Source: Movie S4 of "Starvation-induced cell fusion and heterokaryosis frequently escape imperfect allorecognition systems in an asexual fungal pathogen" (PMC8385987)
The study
The authors let spores (conidia) and germlings of this asexual, haploid fungus fuse through thin bridges called conidial anastomosis tubes (CATs) under starvation. They film fused cells and their nuclei, and test whether autophagy plays a part in what happens after fusion.

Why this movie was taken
It is part of the tests with autophagy-deficient mutants. It shows a self-fusion, meaning both partners are the same strain: Ls.17 H1-mCherry Δatg1. The deleted gene, atg1, is needed to induce autophagy. Red is mCherry-tagged histone H1, which marks nuclei; the grey image showing cell outlines is probably transmitted light (not stated). Single panel, widefield epifluorescence microscope, 24 °C. The printed clock runs from 00:00:00 to 06:30:00 h over 40 frames, matching the stated 10 min interval. No scale bar is visible, and it is not stated whether this movie is a z-projection.

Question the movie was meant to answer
In cells without atg1 that are joined by a CAT, what do the nuclei do over the following hours, where are they, and how many are there in each cell?

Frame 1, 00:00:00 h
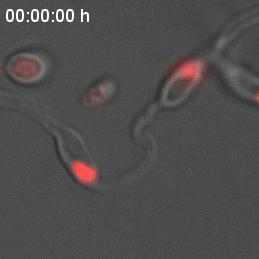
Two genetically identical Δatg1 cells of *Verticillium dahliae* appear joined by a conidial anastomosis tube, a thin, winding bridge running from the pole of one cell to the pole of the other. In this fungus, starved conidia and germlings grow such tubes toward one another. Once wall and membrane open at the contact, cytoplasm becomes continuous and organelles, even nuclei, can cross (PMC8139932). Each haploid cell normally brings one nucleus, so fusion can leave two nuclei in one compartment. The cell might keep both, fuse them or destroy one. Atg1 is the kinase that starts autophagy, so its loss tests whether autophagy is needed for such a nucleus to be removed.

At present each partner still holds one H1-mCherry mass and the bridge contains none, so no transfer is visible. The lower partner's nucleus is compact and sits beside the tube's base, while its other pole extends a hypha-like outgrowth. The upper partner's nucleus lies at the pole away from the tube, with a hazy margin that probably reflects defocus. The outlines alone cannot prove that the bridge is open. Two other conidia, one drifting and one larger at the edge of view, carry weaker, diffuse H1 signal, perhaps because they are less healthy. Another cell, also at the edge of view, lies close to the upper partner, but whether they are connected is unclear.

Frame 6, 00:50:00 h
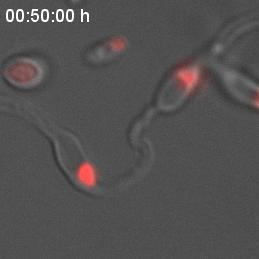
Both Δatg1 partners keep their single nucleus over these 50 minutes, and none enters the anastomosis tube, so fusion-tube contact has not led to prompt nuclear transfer here. The lower nucleus stays beside the tube's base but turns and changes outline, from lying slantwise to standing more upright. Microtubules and their motors, which position nuclei in other filamentous fungi, are probably tugging on it, although cytoplasmic flow could do the same. It makes no net advance into the bridge. The upper nucleus remains at the pole far from the tube. Both nuclei dimmed together at 30 minutes and then recovered, which points to focus or illumination rather than histone loss or chromatin breakdown. Neither has divided.

A loose conidium tumbling nearby now shows compact H1 signal at one end, so the earlier suggestion that its diffuse signal meant poor health is weakened: orientation and focus may explain it. The larger conidium's signal remains weak and diffuse.

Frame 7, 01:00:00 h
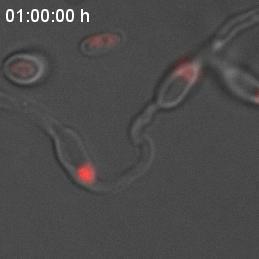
The two Δatg1 partners still keep one nucleus each, and neither nucleus has moved toward the other through the anastomosis tube, which remains free of H1-mCherry. The lower nucleus stays anchored beside the tube's base and now looks rounder, consistent with further turning or a slight change of focus. The upper nucleus holds its place at the pole away from the tube but is much fainter. I would not read this as breakdown: the lower nucleus, the neighbouring cell and the loose conidia dim at the same time while the cell outlines sharpen, so a focus or illumination change is the simpler explanation, as at 30 minutes. Only a fall that persists while the partner's nucleus stays bright would suggest degradation.

The drifting conidium's H1 signal is spread along its length again, in faint patches. With the cell reoriented and dimmer, this is not evidence of nuclear division, and its health remains undecided.

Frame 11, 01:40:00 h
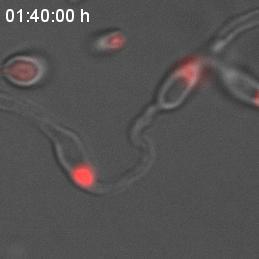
The two Δatg1 partners still hold their nuclei apart, one per cell, after 100 minutes in view. The lower nucleus stays at the base of the anastomosis tube, changing outline slightly without entering it, and the tube carries no H1-mCherry. It may simply be waiting for mitosis: in autophagy-competent pairs of this fungus, passage through a tube always followed division of one partner's nucleus, 0.5–2 hours after the cells joined (PMC8139932). Microtubule anchoring, a neck too narrow to pass without active pulling, or a tube that is not yet open would look the same.

The upper nucleus regains signal within 10 minutes and stays at the far pole, but it levels off at about two-thirds of its opening brightness, whereas the lower nucleus recovers fully. The shared dip still points to focus or illumination. The remaining deficit probably means that this hazier nucleus lies partly out of the focal plane, since no histone signal spreads through the rest of its cell as breakdown might cause. With no compartment yet holding two nuclei, the movie has not tested whether losing Atg1 spares an extra nucleus.

The drifting conidium's signal alternates between two patches and one end as it tumbles, so the patches do not show division. The larger conidium's signal remains diffuse.

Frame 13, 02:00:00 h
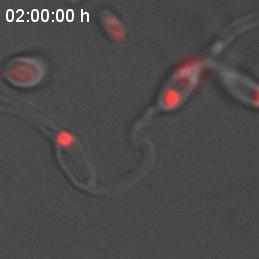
The lower Δatg1 nucleus has most likely divided, sending one daughter through the anastomosis tube into the upper partner. Until 01:50 it sat undivided beside the tube's base. By 02:00 the lower cell holds a smaller, rounder H1-mCherry mass at the opposite pole, beside its outgrowth, while a similarly bright, compact mass lies just inside the upper cell where the tube enters. The upper cell's original hazy nucleus persists at its far pole, so this compartment now appears binucleate.

Mitosis and passage both fell within the 10-minute gap. Spindle elongation probably separated the daughters, with motors or cytoplasmic flow carrying one across. Less likely, the upper nucleus divided while the lower one moved, or the lower nucleus crossed and another arrived from the outgrowth; the matched, smaller masses favour division below.

If so, the tube is open and passable, against my earlier caution about a closed or overly narrow bridge. The test of the extra nucleus's fate without Atg1 starts here.

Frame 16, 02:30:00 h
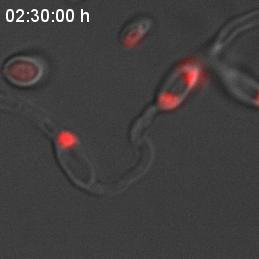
The upper Δatg1 compartment keeps two nuclei, and its tube-side nucleus is still mobile and deformable. At 02:10 H1-mCherry narrows through the neck, with a broad part inside the cell and a slim extension in the tube. By 02:20 the tube is clear and the signal fills the cell's base as a two-lobed crescent, which is more compact by 02:30. Most likely a single nucleus was drawn partway back into the bridge, by motors or cytoplasmic flow, then returned. Its total H1 signal never exceeds that of the one daughter seen at 02:00, and the lower cell keeps its own nucleus throughout, so a second arrival is unlikely. This neck clearly admits nuclear material, strengthening the case for an open bridge.

The tube-side mass and the lower cell's single nucleus are both about a fifth larger in outline than at 02:00, fitting daughters that decondense and expand after mitosis. The far-pole nucleus sharpens and returns to about its brightness at the start of the movie, probably because it turned or came into focus. Neither upper nucleus shows sustained fading, but half an hour is too short to credit that to the loss of Atg1.

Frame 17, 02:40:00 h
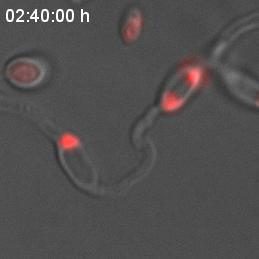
The binucleate Δatg1 compartment holds steady, with both nuclei at opposite ends of the upper cell and a third in the lower cell, and no H1-mCherry in the anastomosis tube. The tube-side nucleus now fits snugly into the cell's base, with a notched face toward the cell's middle. That signal-free middle is possibly a vacuole pressing the nuclei toward the poles, though the outlines do not resolve one. The mass is compact and carries about as much H1 signal as the daughter that appeared at 02:00, as expected of one deformable nucleus.

The far-pole nucleus keeps a bright core inside a broad haze, probably light from out-of-focus chromatin, so a second nucleus there cannot be ruled out. The lower nucleus broadens slightly but stays beside the outgrowth.

No nucleus is clearly fading 40 minutes after the apparent transfer. That is compatible with absent autophagy but too early to attribute to it, because in autophagy-competent pairs of this fungus degradation starts anywhere from 10 minutes to 3 hours after transfer, and not in every pair (PMC8139932).

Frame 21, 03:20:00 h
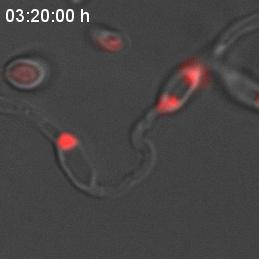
The upper Δatg1 compartment still holds both nuclei, one at each pole, 80 minutes after the apparent transfer, and the lower cell keeps its own beside the outgrowth. No H1-mCherry re-enters the anastomosis tube, so the exchange seems to have paused.

The upper nuclei keep changing outline. At 03:00–03:10 the far-pole signal spreads into an arc capping the cell's middle, then gathers again by 03:20, while the tube-side nucleus flattens across the base and tapers toward the neck. The arc is compatible with a nucleus pressed around a large vacuole, but tilt, defocus or a second nucleus there would look similar.

Neither nucleus fades steadily, and the middle stays almost free of histone signal, at less than a tenth of the nuclear peaks. In the mould *Aspergillus oryzae*, autophagy delivers whole nuclei to vacuoles, where their fluorescent histone then disperses (PMC3004950). If the space here is a vacuole, little nuclear material has been delivered to it. That fits absent autophagy, but only an Atg1-competent pair could show that Atg1 matters.

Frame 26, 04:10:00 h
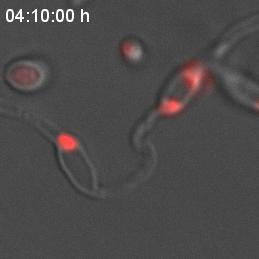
The upper Δatg1 compartment remains binucleate, with no clear loss of either nucleus 130 minutes after the apparent transfer. The lower cell keeps its single nucleus beside the outgrowth, and the anastomosis tube stays free of H1-mCherry, so no further exchange is visible.

Only small-scale nuclear movement continues. The tube-side nucleus rounds up, then flattens back against the cell's base without entering the neck, while the lower nucleus turns slightly; microtubule forces or cytoplasmic flow probably cause this.

The far-pole nucleus is the one to watch. In *Fusarium oxysporum* fusions, a nucleus divides, a daughter enters the partner cell, and degradation of the host nucleus has been reported several hours later (PMC5937734). Here the resident's bright core looks broader and paler at 04:00–04:10, but its total H1 signal holds at the level of the preceding half hour, so the chromatin is spread or defocused and not lost. The cell's middle stays dark, with no spreading histone signal. Survival so far fits a need for Atg1, without proving it.

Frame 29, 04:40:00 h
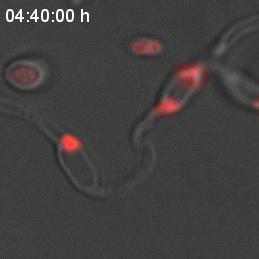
The upper Δatg1 compartment is still binucleate 160 minutes after the apparent transfer, and its resident far-pole nucleus now looks intact. The paling I flagged at 04:00–04:10 did not last: H1-mCherry regained a bright, compact core by 04:20–04:30, which fits turning or defocus better than digestion. By 04:40 the signal is a hooked arc around a dimmer pocket, as at 03:00–03:10. This recurring shape suggests a deformable nucleus repeatedly pressed against something, possibly a vacuole, though two overlapping nuclei remain possible.

The tube-side nucleus again points a taper into the neck without leaving the cell. A pull from microtubule motors or cytoplasmic flow could draw it out this way, as could simple confinement by the narrowing wall. The lower nucleus stays beside the outgrowth, and the tube carries no H1-mCherry.

The cell's middle remains free of histone signal, so neither nucleus shows signs of breakdown, as expected if removal requires Atg1.

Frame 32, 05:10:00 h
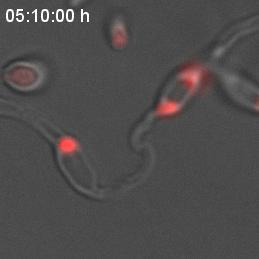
The upper Δatg1 compartment stays binucleate 190 minutes after the apparent transfer, and its two nuclei neither fuse nor divide. They remain at opposite poles with a histone-free middle between them. The lower cell keeps its nucleus beside the outgrowth, merely rounding up, and no H1-mCherry enters the anastomosis tube.

The far-pole nucleus leans along one side wall by 05:00, its signal drawn out toward the cell's middle, and is still lopsided at 05:10. The tube-side nucleus shortens its taper at the neck, becomes briefly triangular, then flattens across the base. Such shapes suit soft nuclei squeezed between the wall and a possible vacuole, with cytoskeletal forces probably adding to the movement.

No nucleus has clearly divided since 02:00, so starvation may be holding the cell cycle. Neither upper nucleus fades persistently, which still fits a need for Atg1 in removal, though this movie lacks the autophagy-competent comparison.

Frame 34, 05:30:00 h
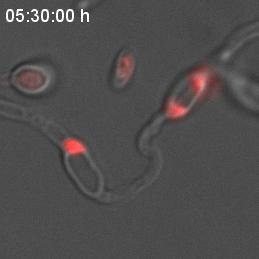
The upper Δatg1 compartment remains binucleate 210 minutes after the apparent transfer, and its nuclei still only change shape. The tube-side nucleus develops a notch facing the cell's middle and sends an arm up one side wall, while the far-pole nucleus stays stretched along the opposite wall. Together they look moulded around a histone-free core.

The lower nucleus does something similar, going from round to a wedge that caps the cell at the mouth of the outgrowth, above a clear, smooth oval interior. Rounded outlines also appear inside the outgrowth. Large vacuoles, common in starved hyphae, would explain both, and this modestly strengthens my earlier guess, although the sharper focus may simply reveal the wall better and no vacuole marker is present.

The anastomosis tube carries no H1-mCherry, and no nucleus divides or steadily fades. Both upper nuclei therefore persist, as expected if their removal needs Atg1.

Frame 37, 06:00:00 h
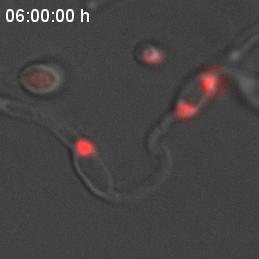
The upper Δatg1 compartment remains binucleate 240 minutes after the apparent transfer, and the distribution of nuclei in the fused pair is unchanged: one nucleus stays beside the lower cell's outgrowth, two sit at opposite poles above, and the tube carries no H1-mCherry.

The nuclei relax into more compact shapes. The tube-side nucleus withdraws its side-wall arm and becomes a blunt wedge, the far-pole nucleus gathers into an oval, and the lower nucleus gradually rounds up. The far-pole signal now looks like one mass, which weakens the idea of two overlapping nuclei there, although its haze persists. The lower cell's clear oval interior outlasts this rounding, so a vacuole may confine the nucleus but does not alone set its shape. Cytoskeletal pull probably varies too, and a focus shift by 06:00 could exaggerate the compactness.

Compaction could precede mitosis or nuclear death, but no nucleus splits, fragments or fades. Both upper nuclei therefore persist, still compatible with removal needing Atg1.

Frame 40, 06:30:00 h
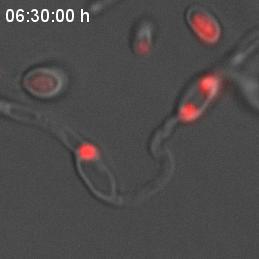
The upper Δatg1 compartment ends the movie still binucleate, 270 minutes after the apparent transfer, with one nucleus in the lower cell and no H1-mCherry seen along the tube beyond the neck. The compaction at 06:00 led to neither mitosis nor death. The tube-side nucleus pushes a short taper into the neck at 06:10, withdraws it, and rounds up by 06:30. The far-pole nucleus is drawn out along the side wall at 06:20, then mostly regathers. Motors or cytoplasmic flow probably tug on soft nuclei that stay near their poles.

Both upper nuclei keep strong histone signal, the tube-side one as much as when it arrived, and the cell's middle stays dark, so the extra nucleus has not visibly been eliminated. In autophagy-competent pairs of this fungus, removal, when seen, began 10 minutes to 3 hours after transfer (PMC8139932), so this pair has outlasted that range. That fits removal needing Atg1, but some competent pairs also kept both nuclei while watched, so one pair cannot exclude tolerance or slower degradation.

An unattached conidium that drifts in carries bright H1 signal throughout its interior, perhaps because it is dying, but it says nothing about the fused pair.

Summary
Conidial anastomosis tubes join starved *Verticillium dahliae* cells, so that cytoplasm and sometimes nuclei can pass between them. Here two Δatg1 cells of the same strain are already bridged at 00:00, each with one H1-mCherry nucleus: the lower one beside the tube's base, the upper one at the pole away from the tube. This arrangement lasts until 01:50. By 02:00 the lower cell has a smaller nucleus at its opposite pole, and a matching one lies just inside the upper cell, each about two-thirds of the earlier nucleus in outline. The lower nucleus most likely divided and sent a daughter through the tube, although both steps fell between frames. At 02:10 the incoming nucleus stretches back into the neck, and it returns by 02:20 with no gain in H1 signal, so no second nucleus followed it. From then until 06:30 the upper cell holds two nuclei at opposite poles and the lower cell one. They change shape, probably under cytoskeletal pull and confinement, but none visibly divides, fuses or steadily fades.

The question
The movie answers this largely. One nucleus per cell until 01:50 becomes one in the lower cell and apparently two in the upper cell from 02:00 to 06:30. The frames at 01:40, 03:20, 05:10 and 06:30 show the change and its persistence. The upper cell's count is less certain because haze at its far pole could hide another nucleus, although it looks like a single mass late on. How the extra nucleus arrived is inferred. Its survival for 270 minutes contrasts with the authors' autophagy-competent self-fusion (Movie S3), where a daughter crosses by 01:40, an Atg8 signal marks the resident nucleus at 01:50, and that nucleus is gone by 02:00. It also outlasts the 10 minutes to 3 hours after which removal began in earlier recordings (PMC8139932). This fits a need for Atg1, but competent pairs did not always remove a nucleus while watched, so many pairs of each strain are needed.

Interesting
1. Division and transfer seem coupled. The lower nucleus waited at least 110 minutes beside the tube, then a nucleus crossed within 10 minutes while another appeared at the opposite pole. In autophagy-competent cells all 34 recorded crossings followed a division and began within about 5 minutes of it (PMC8139932), so the coupling appears not to need Atg1. Confidence in the coupling is good; whether spindle elongation drives the crossing is a guess. Imaging tubulin and H1 every 20–30 seconds, with microtubule drugs, would test it.

2. The upper resident did not visibly divide when the lower nucleus apparently did, despite the bridge; the resident in Movie S3 did not divide either. Mitotic control may be local to each nucleus, or the tube may have been closed or restrictive until then. Confidence is moderate because of the haze. Photobleaching cytoplasmic GFP would test continuity, and a cell-cycle reporter would test timing.

3. The nuclei repeatedly mould around a clear middle, most plainly at 05:30. Large vacuoles may confine them to the poles and perhaps limit further movement. In Movie S3 nuclei sit beside large bodies filled with sGFP-Atg8 signal, probably vacuoles, which makes this more plausible. Confidence in the shape changes is good, but in the vacuole only modest. A vacuolar dye with z-stacks, compared with wild type, would test it.

